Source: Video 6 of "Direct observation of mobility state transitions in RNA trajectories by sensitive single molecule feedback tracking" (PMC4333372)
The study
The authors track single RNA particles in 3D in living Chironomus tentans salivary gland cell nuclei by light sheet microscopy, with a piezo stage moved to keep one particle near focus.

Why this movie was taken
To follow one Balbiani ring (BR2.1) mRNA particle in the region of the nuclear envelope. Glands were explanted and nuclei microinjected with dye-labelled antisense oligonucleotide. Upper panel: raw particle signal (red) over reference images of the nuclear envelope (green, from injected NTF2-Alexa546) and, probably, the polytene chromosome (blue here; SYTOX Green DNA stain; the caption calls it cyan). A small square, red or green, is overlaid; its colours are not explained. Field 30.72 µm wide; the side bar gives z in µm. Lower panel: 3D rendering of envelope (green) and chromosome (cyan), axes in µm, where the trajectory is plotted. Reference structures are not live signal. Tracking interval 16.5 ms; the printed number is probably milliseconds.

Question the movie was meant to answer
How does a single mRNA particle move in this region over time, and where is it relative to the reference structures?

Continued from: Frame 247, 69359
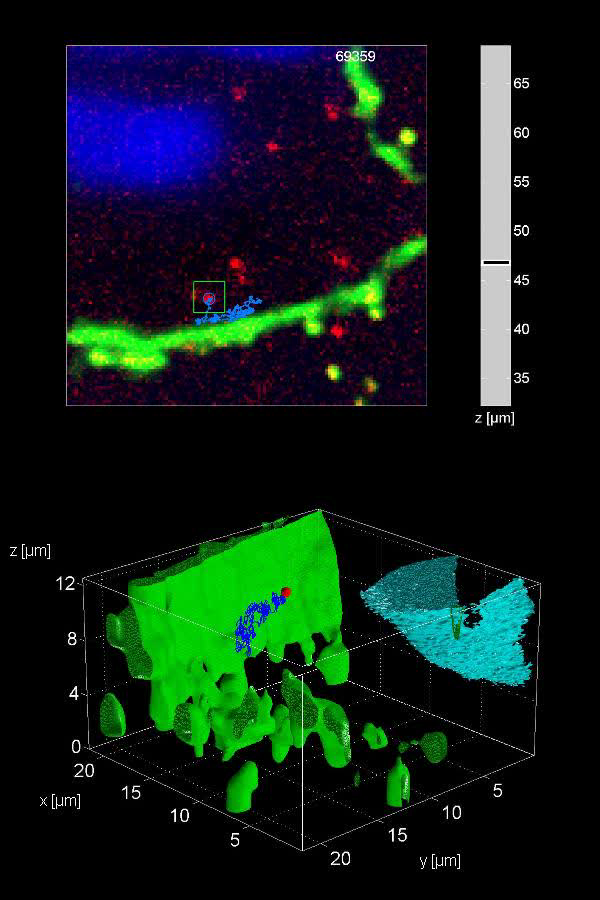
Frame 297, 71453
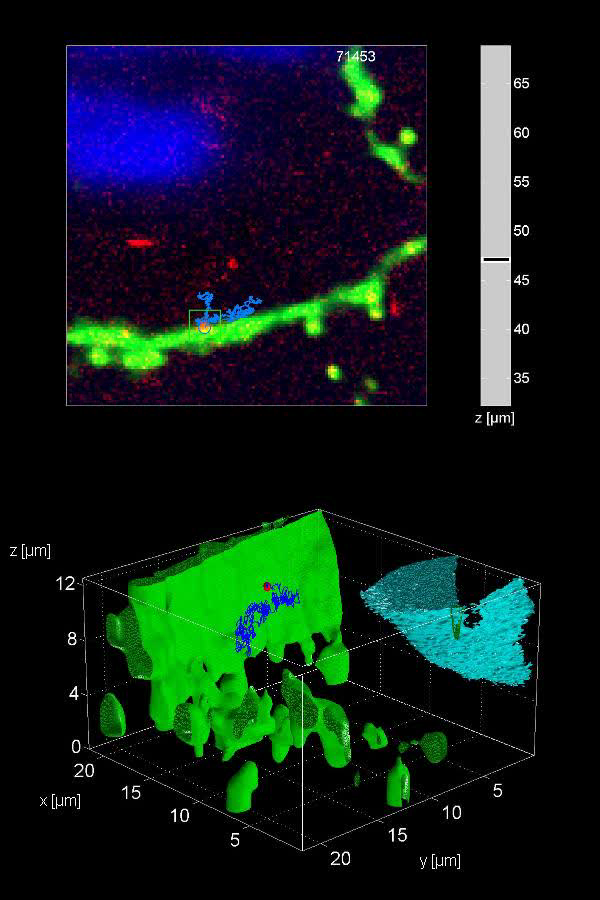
The BR2.1 mRNP ends its nucleoplasmic excursion and returns to the envelope, now overlapping the reference band about as deeply as it did near 65700. Until about clock 70734 (roughly 1.4 s with the clock in milliseconds) its sampled positions wander within less than a micrometre laterally, about 2.5 µm from the envelope. It then moves about 1.5 µm toward it by 71093 and another 1.2 µm or so by 71453, near where it lingered before. There its marker in the 3D view is partly sunk into the rendered envelope surface.

The departure was therefore temporary, and the long stay away from any pore again shows that slow mRNP movement needs no pore binding. Return by diffusion to a nearby surface is expected, so directed transport need not be invoked. The overlap could mean entry into a pore or basket, but optical blur and the steep, static reference could produce it too. Export is not shown: nothing yet emerges on the cytoplasmic side. Weak signal, and another spot inside the search window at 71093, make the return path less certain.

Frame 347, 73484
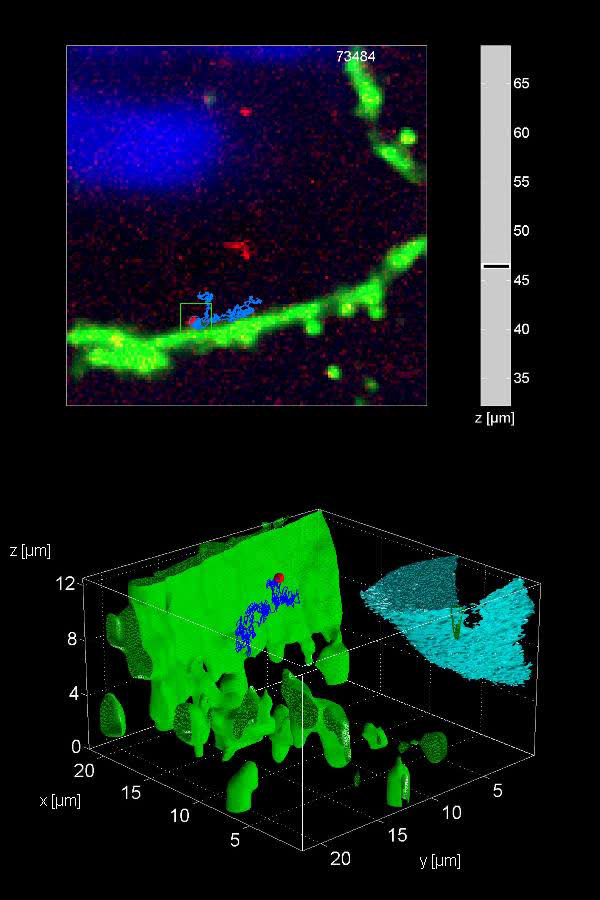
The BR2.1 mRNP lingers at the envelope for about 2 s (clock in milliseconds), then ends on the nucleoplasmic margin, again without visible export. Its sampled positions shift about 0.4 µm by clock 71781, then vary by only about 0.2 µm per sample until 72797. It then drifts further along the envelope and slightly inward, ending about 1 µm from its 71453 position. In depth it makes a reversible excursion of nearly 1 µm between about 72390 and 72468; several consecutive readings agree, so this is more credible than the single-frame jumps.

The earlier overlap now looks less like pore entry, because the particle reappears as a compact signal just inside, although a changed reference slice contributes to that separation. The slow middle phase could still reflect a failed basket contact: earlier work in these glands found pore interactions lasting from 65 ms to several seconds, with 60 to 75% of particles returning to the nuclear interior (PMC5501912). Hindered diffusion beside a barrier fits equally well, as does chance, and the faint mid-interval signal limits certainty.

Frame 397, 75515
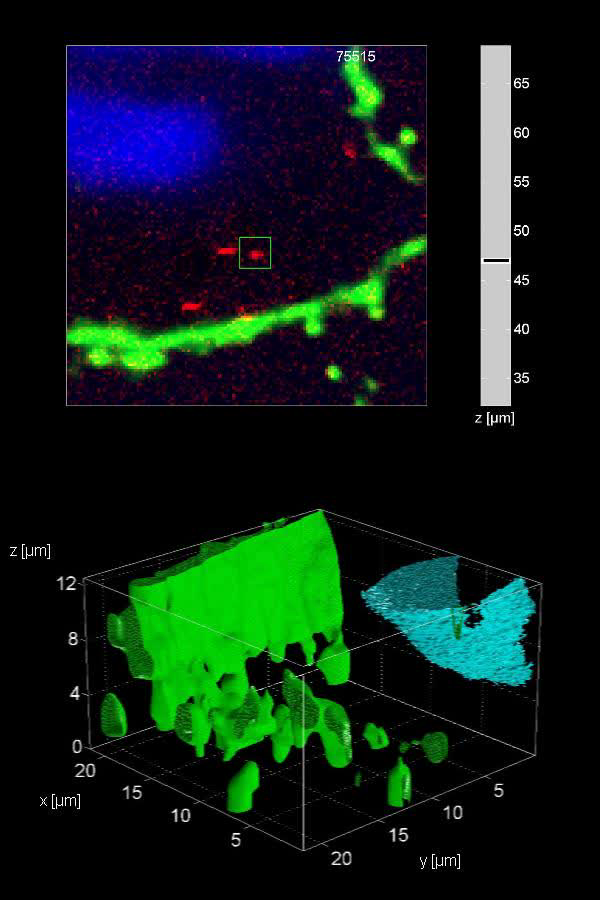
The followed BR2.1 mRNP edges off the envelope again, and its recorded trajectory then ends without visible export. Until clock 74500 it drifts about 0.6 µm along the envelope and inward, slow enough for hindered or unbound diffusion. It is last marked at 74703, about 1 µm inside the envelope. By 74828 its signal has nearly vanished inside the search window, most likely through defocus or dye blinking; pore passage cannot be inferred from a disappearance. At 75140 two labelled spots are near its last position, one about 0.7 µm away in the nucleoplasm and one at the envelope's edge. The nucleoplasmic RNP is still there at 75515. It is plausibly the same particle, but the break leaves its identity unproven.

The search window now encloses a different RNP, between 4 and 5 µm from the envelope. That particle was already there before the loss, so this is a new target and not a jump. It shifts only about half a micrometre over roughly 0.6 s (clock in milliseconds), again showing slow motion far from any pore. Another RNP reaches the envelope's inner margin several micrometres away at 75468 and overlaps it at 75515, but contact is unproven.

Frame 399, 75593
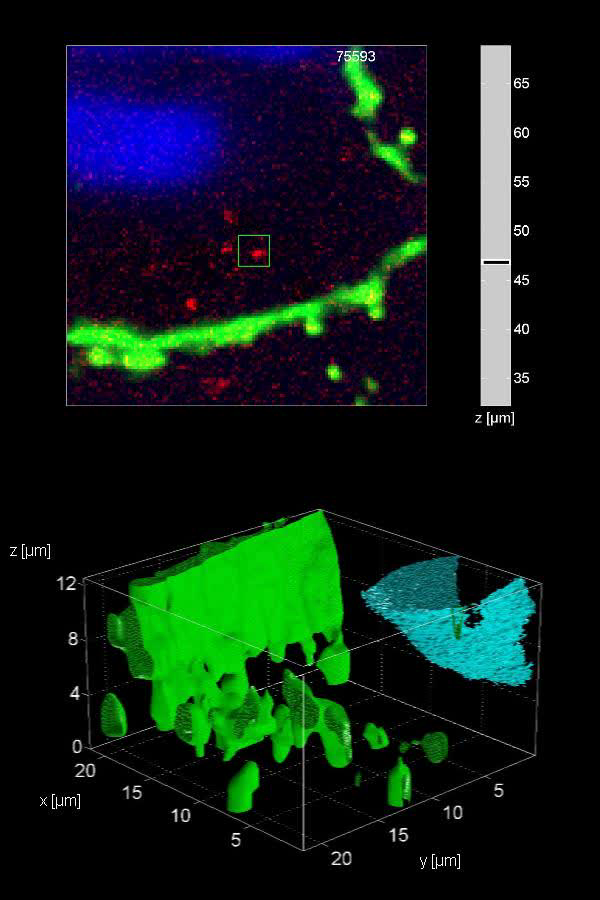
The BR2.1 mRNP now being followed barely moves in the nucleoplasm, between 4 and 5 µm from the envelope. Over 78 ms (clock in milliseconds) it shifts laterally by no more than about 0.2 µm, and the stage makes only small, reversing changes in depth. Slow diffusion or brief hindrance would each look like this over so short a time, but a pore cannot be what holds it here. The separate RNP nearer the envelope, plausibly the one followed earlier, also stays almost in place.

The signal overlapping the envelope at 75515 is gone by 75547, so it supports at most a fleeting encounter there. A spot then seen about 2.8 µm inside is too far away to be the same mRNP diffusing for 32 ms, and a diffuse patch on the cytoplasmic side at 75593 has no continuous track linking it to export.

The near-envelope spot rounds up without travelling, so its earlier elongation probably reflects depth-dependent optics rather than motion.

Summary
In this *Chironomus* salivary gland nucleus, BR2.1 mRNA packaged into large mRNPs must reach the envelope by wandering from its gene, then engage a pore. Times are clock values in milliseconds. One mRNP is marked from 59312, beside the envelope. It lingers, then moves along the nucleoplasmic side with many reversals (to 62906). It returns by 64500 and remains close until about 65750. It then drifts along the envelope to a new site between 67140 and 67468, where it lingers until 68500. By 69359 it is about 2.3 µm inside, and it stays about 2.5 µm out until 70734. It returns by 71453, dwells for about 2 s, then edges away and is last marked at 74703. In about 15 s it explores roughly 6.5 µm laterally along the envelope and drifts over 3 µm in depth, without visible export. Its lateral motion corresponds to about 0.3 to 0.4 µm²/s, near the slower main mobility reported for mRNPs in these glands (0.5 µm²/s; PMC2909143). A different nucleoplasmic RNP is followed at the end.

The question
Partly answered. The mRNP moves irregularly and stays on the nucleoplasmic side, from overlapping the reference margin to about 2.5 µm inside, far from the probable chromosome. Frames at 62906 and 65672 show its wandering near the envelope; 69359 shows it clearly separated; 71453 and 73484 show its return and dwell. Reversals argue against sustained directed transport, and travel along the envelope rules out one pore holding it throughout. Its slow and faster spells look like mobility changes, but diffusion at one constant mobility gives a similar range, so this record does not prove strong switching between states; milder changes remain possible. Single-frame depth jumps of up to about 1 µm mostly reverse at once and are largely localisation error. The movie does not resolve pores or prove contact. The envelope is a static reference and the signal was lost near 74750, so the particle's final fate is unknown.

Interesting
1. The mRNP repeatedly revisits the envelope. It might be scanning for an available pore, held by weak basket contacts, or simply diffusing slowly beside a barrier. The returns are fairly certain; their cause is not. Many trajectories could be compared with simulated diffusion beside a reflecting wall, with and without basket disruption (for example, Tpr depletion or blocking antibodies).

2. The mRNP wanders within less than a micrometre for over 1 s about 2.5 µm inside the envelope (until 70734). Non-chromatin structures could hinder it there, but this is also an ordinary slow spell for a diffusing particle. Inert dextran of similar size already shows a slow fraction in these nuclei (PMC2909143); tracking it alongside labelled candidate structures would test this.

3. A second bright RNP sits at the cytoplasmic margin of the envelope for about 0.3 s (64203 to 64531), less than 2 µm from the tracked mRNP, then is lost. It could be leaving a pore or touching the envelope from outside; its presence is clear, its origin unseen. Tracking from the nucleoplasm with live pore labelling would decide.

4. NTF2-positive bodies lie apart from the main envelope on its cytoplasmic side (59047, 69359). They could be pore-containing annulate lamellae, envelope folds or NTF2 aggregates. Their presence is clear, their identity speculative. Electron microscopy and nucleoporin and lamin labelling would distinguish these.

